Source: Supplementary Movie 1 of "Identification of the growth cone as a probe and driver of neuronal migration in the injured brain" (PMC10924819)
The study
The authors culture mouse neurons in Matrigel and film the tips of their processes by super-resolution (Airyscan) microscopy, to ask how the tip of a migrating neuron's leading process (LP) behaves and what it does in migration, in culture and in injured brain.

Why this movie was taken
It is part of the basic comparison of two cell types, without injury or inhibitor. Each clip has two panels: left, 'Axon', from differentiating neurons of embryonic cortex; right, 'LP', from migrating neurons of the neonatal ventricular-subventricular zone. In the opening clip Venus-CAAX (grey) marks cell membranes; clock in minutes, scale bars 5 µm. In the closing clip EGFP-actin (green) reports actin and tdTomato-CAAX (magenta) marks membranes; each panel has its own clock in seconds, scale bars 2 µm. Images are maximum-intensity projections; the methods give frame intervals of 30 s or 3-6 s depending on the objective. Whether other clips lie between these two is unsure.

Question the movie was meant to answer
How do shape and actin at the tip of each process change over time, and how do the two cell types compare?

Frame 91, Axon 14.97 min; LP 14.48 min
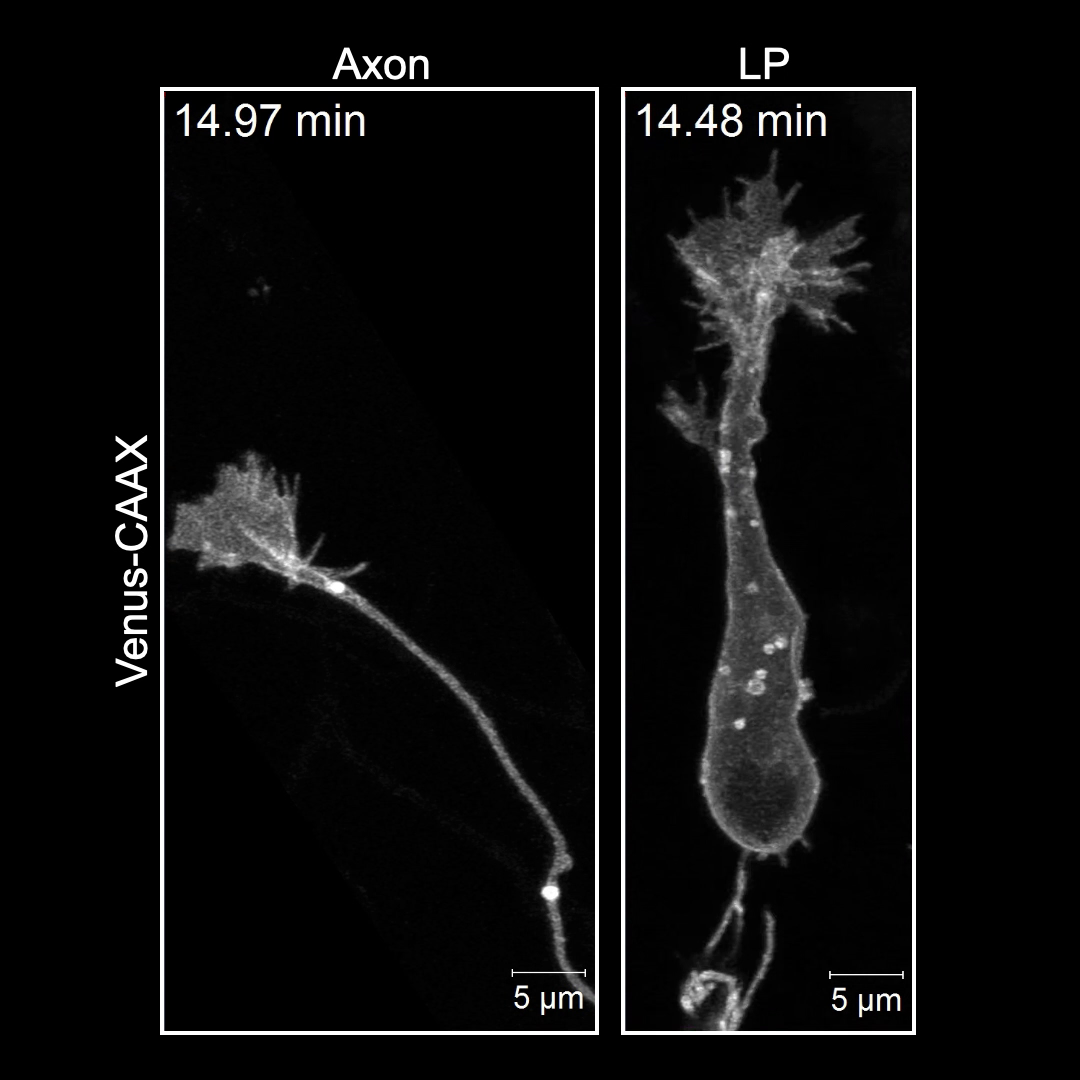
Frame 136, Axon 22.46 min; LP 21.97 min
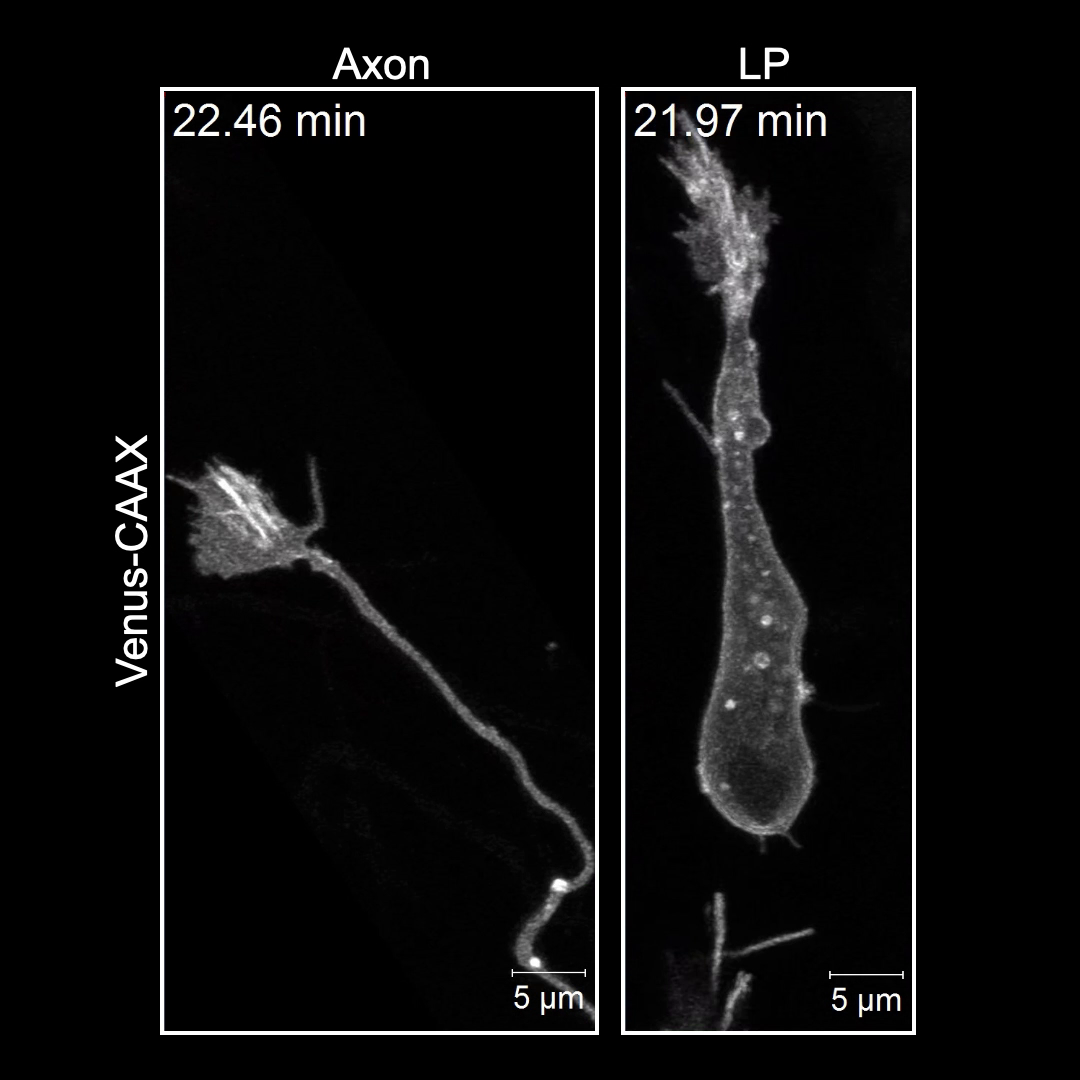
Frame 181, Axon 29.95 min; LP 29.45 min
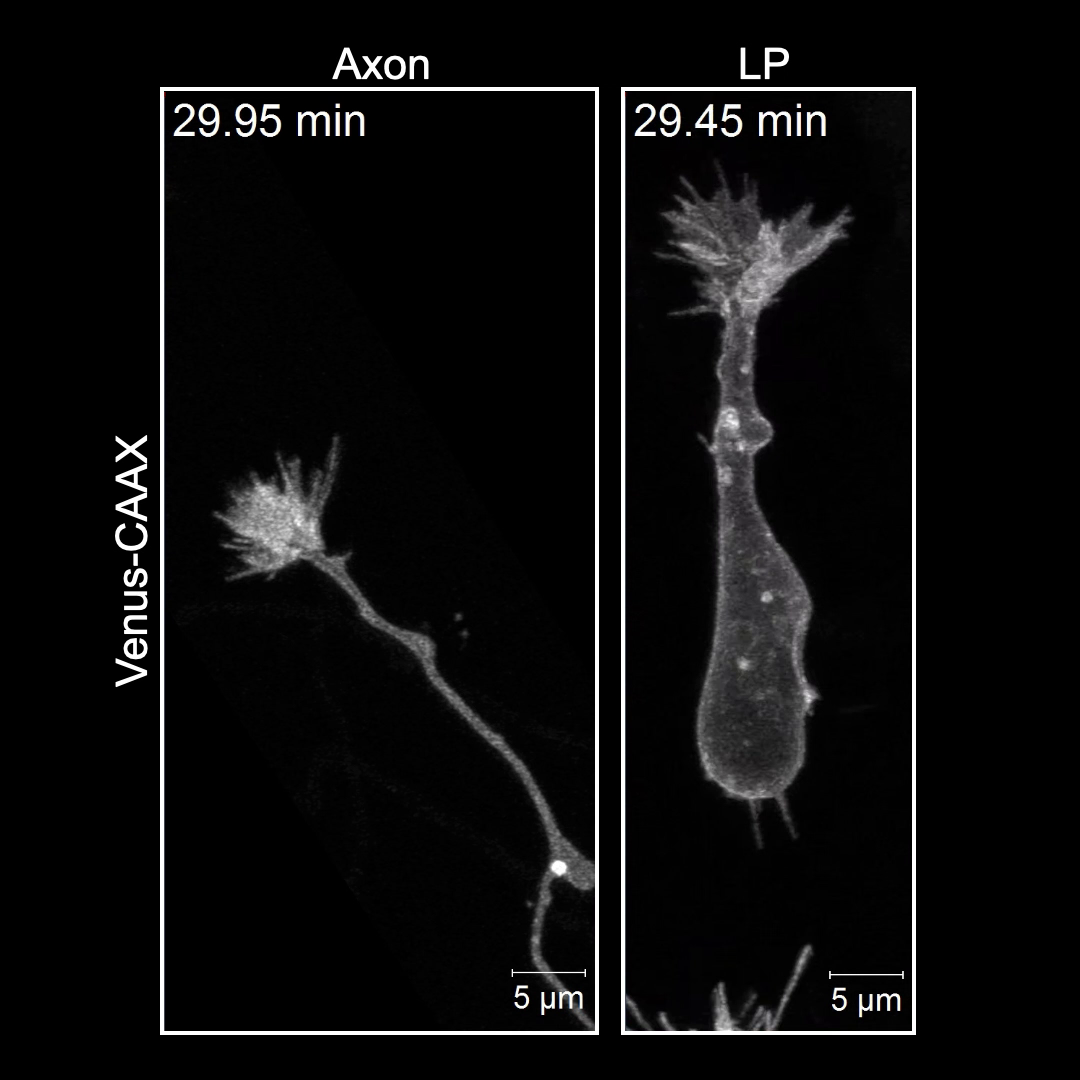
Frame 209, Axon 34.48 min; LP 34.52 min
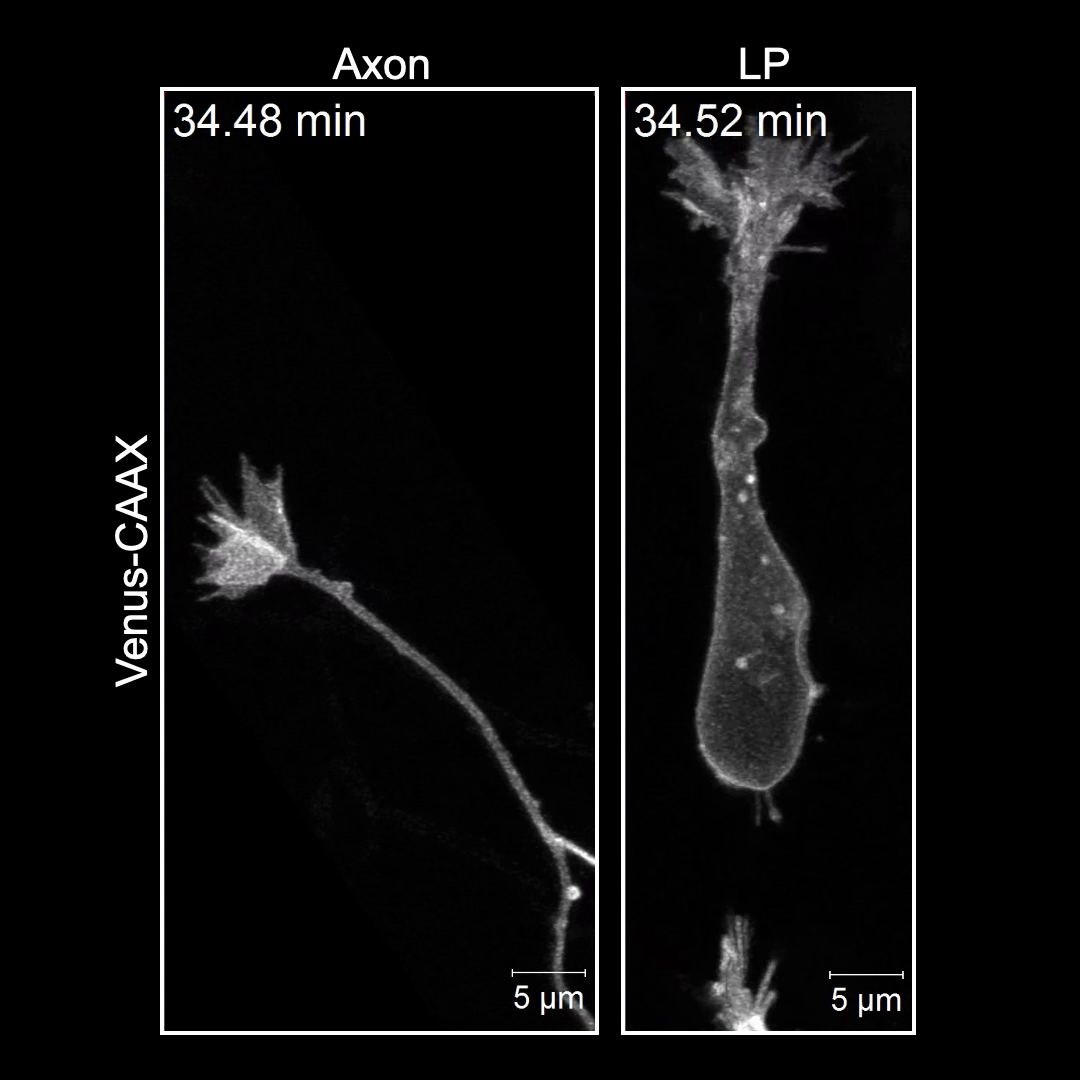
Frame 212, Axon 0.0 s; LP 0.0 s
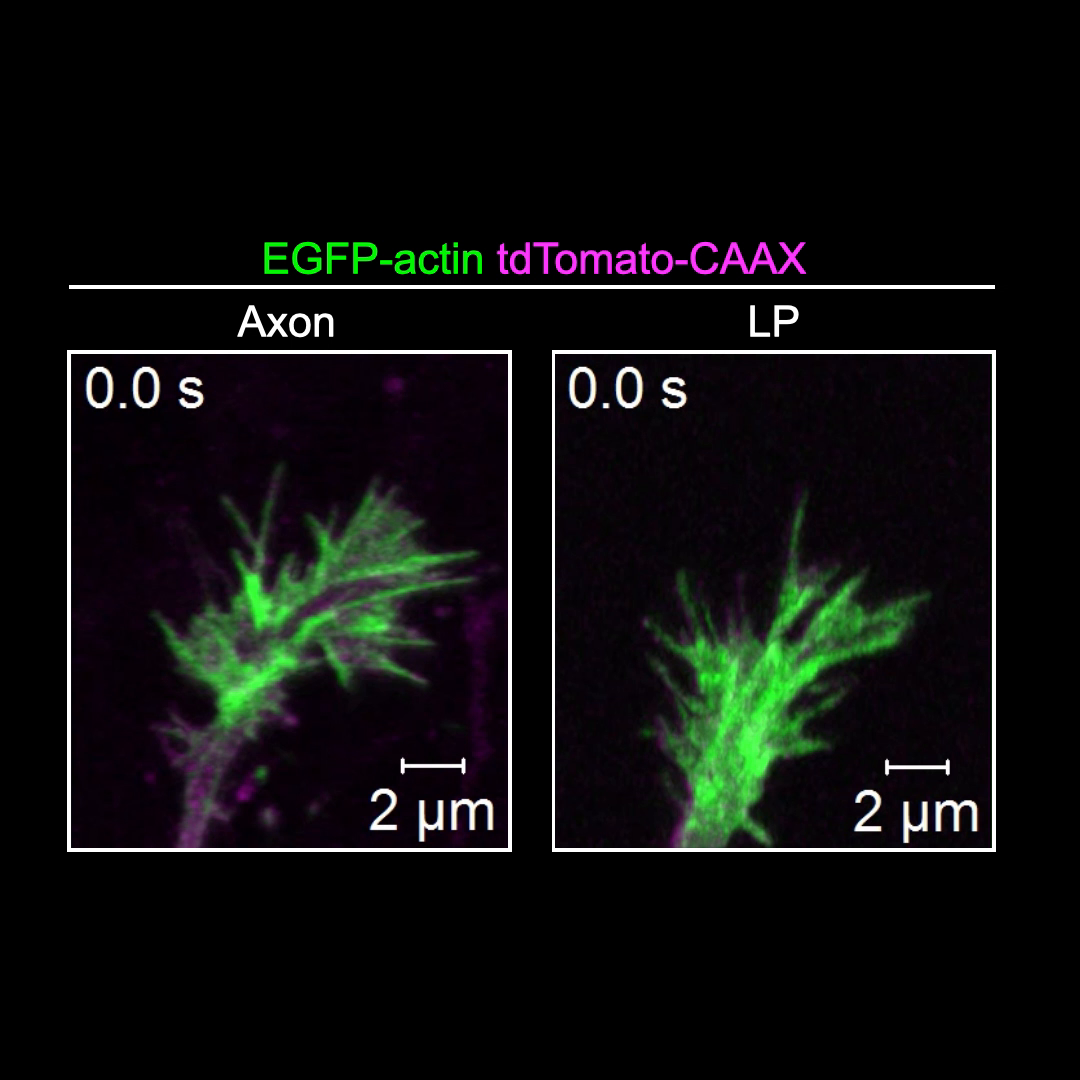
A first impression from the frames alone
A small membrane spike on the soma's flank stays fixed in the gel while the cell body slides past it. At first the soma's flank carries a bumpy patch of membrane. From about 10 min this is one small bright spike that stays within roughly 1 µm of the same place until 34.5 min, while the soma's rear advances about 5 µm. It therefore ends up closer to the rear. A faint thin strand seems to reach it from outside in some frames. My notes missed it. With the stationary neck fold, it gives a second surface mark that does not travel with the cell body. I infer either a point adhesion to the gel or a neighbouring process, or soma contents moving forward inside a locally stationary surface. A soma-level anchor could resist the pull of the tip and help explain creeping without a jump.

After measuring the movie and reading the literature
Fixed membrane spike as cell body creeps past
In one migrating neuron, a small membrane bump on the side of the cell body stays in place for over 20 minutes, close to a faint outside strand, while the back of the cell moves about 5 µm towards it; what holds the bump is untested.

What holds the spike cannot be tested here: a projection gives no depth, and there is no adhesion marker, bead or cut. The claim is limited to one cell: 1 of 1 in this movie, and 0 of 3 translocating cells in Movies 2 and 3, which are coarser.

In the membrane clip, the right flank of a migrating neuron's cell body carries a small spike that does not travel with the cell. From 11.5 to 34.5 min its filtered position varies with an SD of 0.13 µm and a range of 0.6 µm, while the rear advances 5.2 µm and the gap between them falls from 11.4 to 6.6 µm. Ridge tracking agrees: 0.14 µm against 4.4 µm from 13 min. Unfiltered, the range is 0.9 µm. The spike forms when two flank marks converge and fuse at about 10-12 min.

A faint strand from the right lies about 1 µm behind the spike from the first frames. It shifts only about 0.4 µm, as the spike does, so drift cannot account for the 5 µm difference. It seems to join the spike in some frames, but a gap is visible in many others, and it fades while the spike stays sharp. It has no continuation beyond the soma.

Other surface marks give a mixed picture. A nub nearer the rear moved 1.0 µm while the rear moved 2.4 µm, but an earlier nub moved fully with the rear (0.45 against 0.43 µm), and a diffuse left fringe went backward 0.7 µm. So the surface does not move as one, and neither uniform sliding nor a single anchor is proven.

My reading is a local contact with the strand (about 40%), then adhesion to the gel (30%), then a passive mark on a slow surface with contents moving inside (25%), then an artefact (5%). The braking idea is unsupported: the rear was slower before the spike formed, about 4 µm/h, than after, about 14 µm/h.

The paper shows this cell in Fig. 1b with the spike unmarked; Supp. Fig. 1, the legends and the text passages read do not mention it. The Peer Review File was not opened. The nearest known work, PMC3062553, found contact points with the matrix just ahead of the nucleus in the same kind of neuron. What remains new is a live view of one fixed spike in one cell. A z-stack at the spike, labelled neighbours and cutting the strand would decide it.

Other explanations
1. Point adhesion to Matrigel, with the strand nearby by chance or the cell's own tether: about 30%. For: the spike outlasts the strand; gaps to the strand. Against: strand present at the site throughout. No adhesion marker.
2. No anchor: front-soma and shaft surface is near-stationary in general while contents move forward inside, the spike being only a visible mark: about 25%. For: the late nub also lags the rear (1.04 against 2.43 µm); stationary shaft patches in Movie 3; the cell widens at the spike row from 70 to 119 px. Against: the early nub moved with the rear (0.45 against 0.43 µm), and flank marks converged rather than staying put.
3. Drift, registration, or an overlaid structure of another cell: about 5%. For: projection only; no independent bead; spike and strand share a 0.4 µm shift. Against: the spike is continuous with the cell outline and moves outward with it (x about 188 to 200), and 0.4 µm cannot explain a 5 µm difference.

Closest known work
Nearest, opened: PMC3062553. Same: SVZ-derived neurons in Matrigel, points of contact with the matrix in the dilation just ahead of the nucleus, with adhesion proposed to be weakened before the soma moves. Differs: it does not, in the passages read, follow one membrane contact live while the soma passes. What is left as new is only the live record of one fixed flank spike in one cell.
PMC7490296 (opened): review; reduced adhesion at the cell body helps somal translocation. General mechanism, no fixed spike.
PMC11790904 (opened): olfactory interneurons in Matrigel, membrane tension and rear contraction; no flank anchor in the passages read.
PMC2440755 (abstract opening only): intermittent nuclear movement within the plasma membrane.
PMC2910478 (abstract opening only): some filopodia of motile cells are stationary.

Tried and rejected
Rear detection by opening failed where the following cell's filopodia touch the rear; replaced by width-based rear with median filter; one frame (74) still gave an outlier before filtering. Neck-bulge tracking failed after about 14 min, so the first reader's stationary neck fold is not tested. A left-flank fringe track went 0.68 µm backward while the rear advanced 1.71 µm; it is not a discrete mark, but I report it as a reading against uniform surface motion. Vesicle tracks partly jump. A 66 px scale measured the text, not the bar. Earlier wording that the strand is traced continuously to the spike was too strong and is withdrawn.

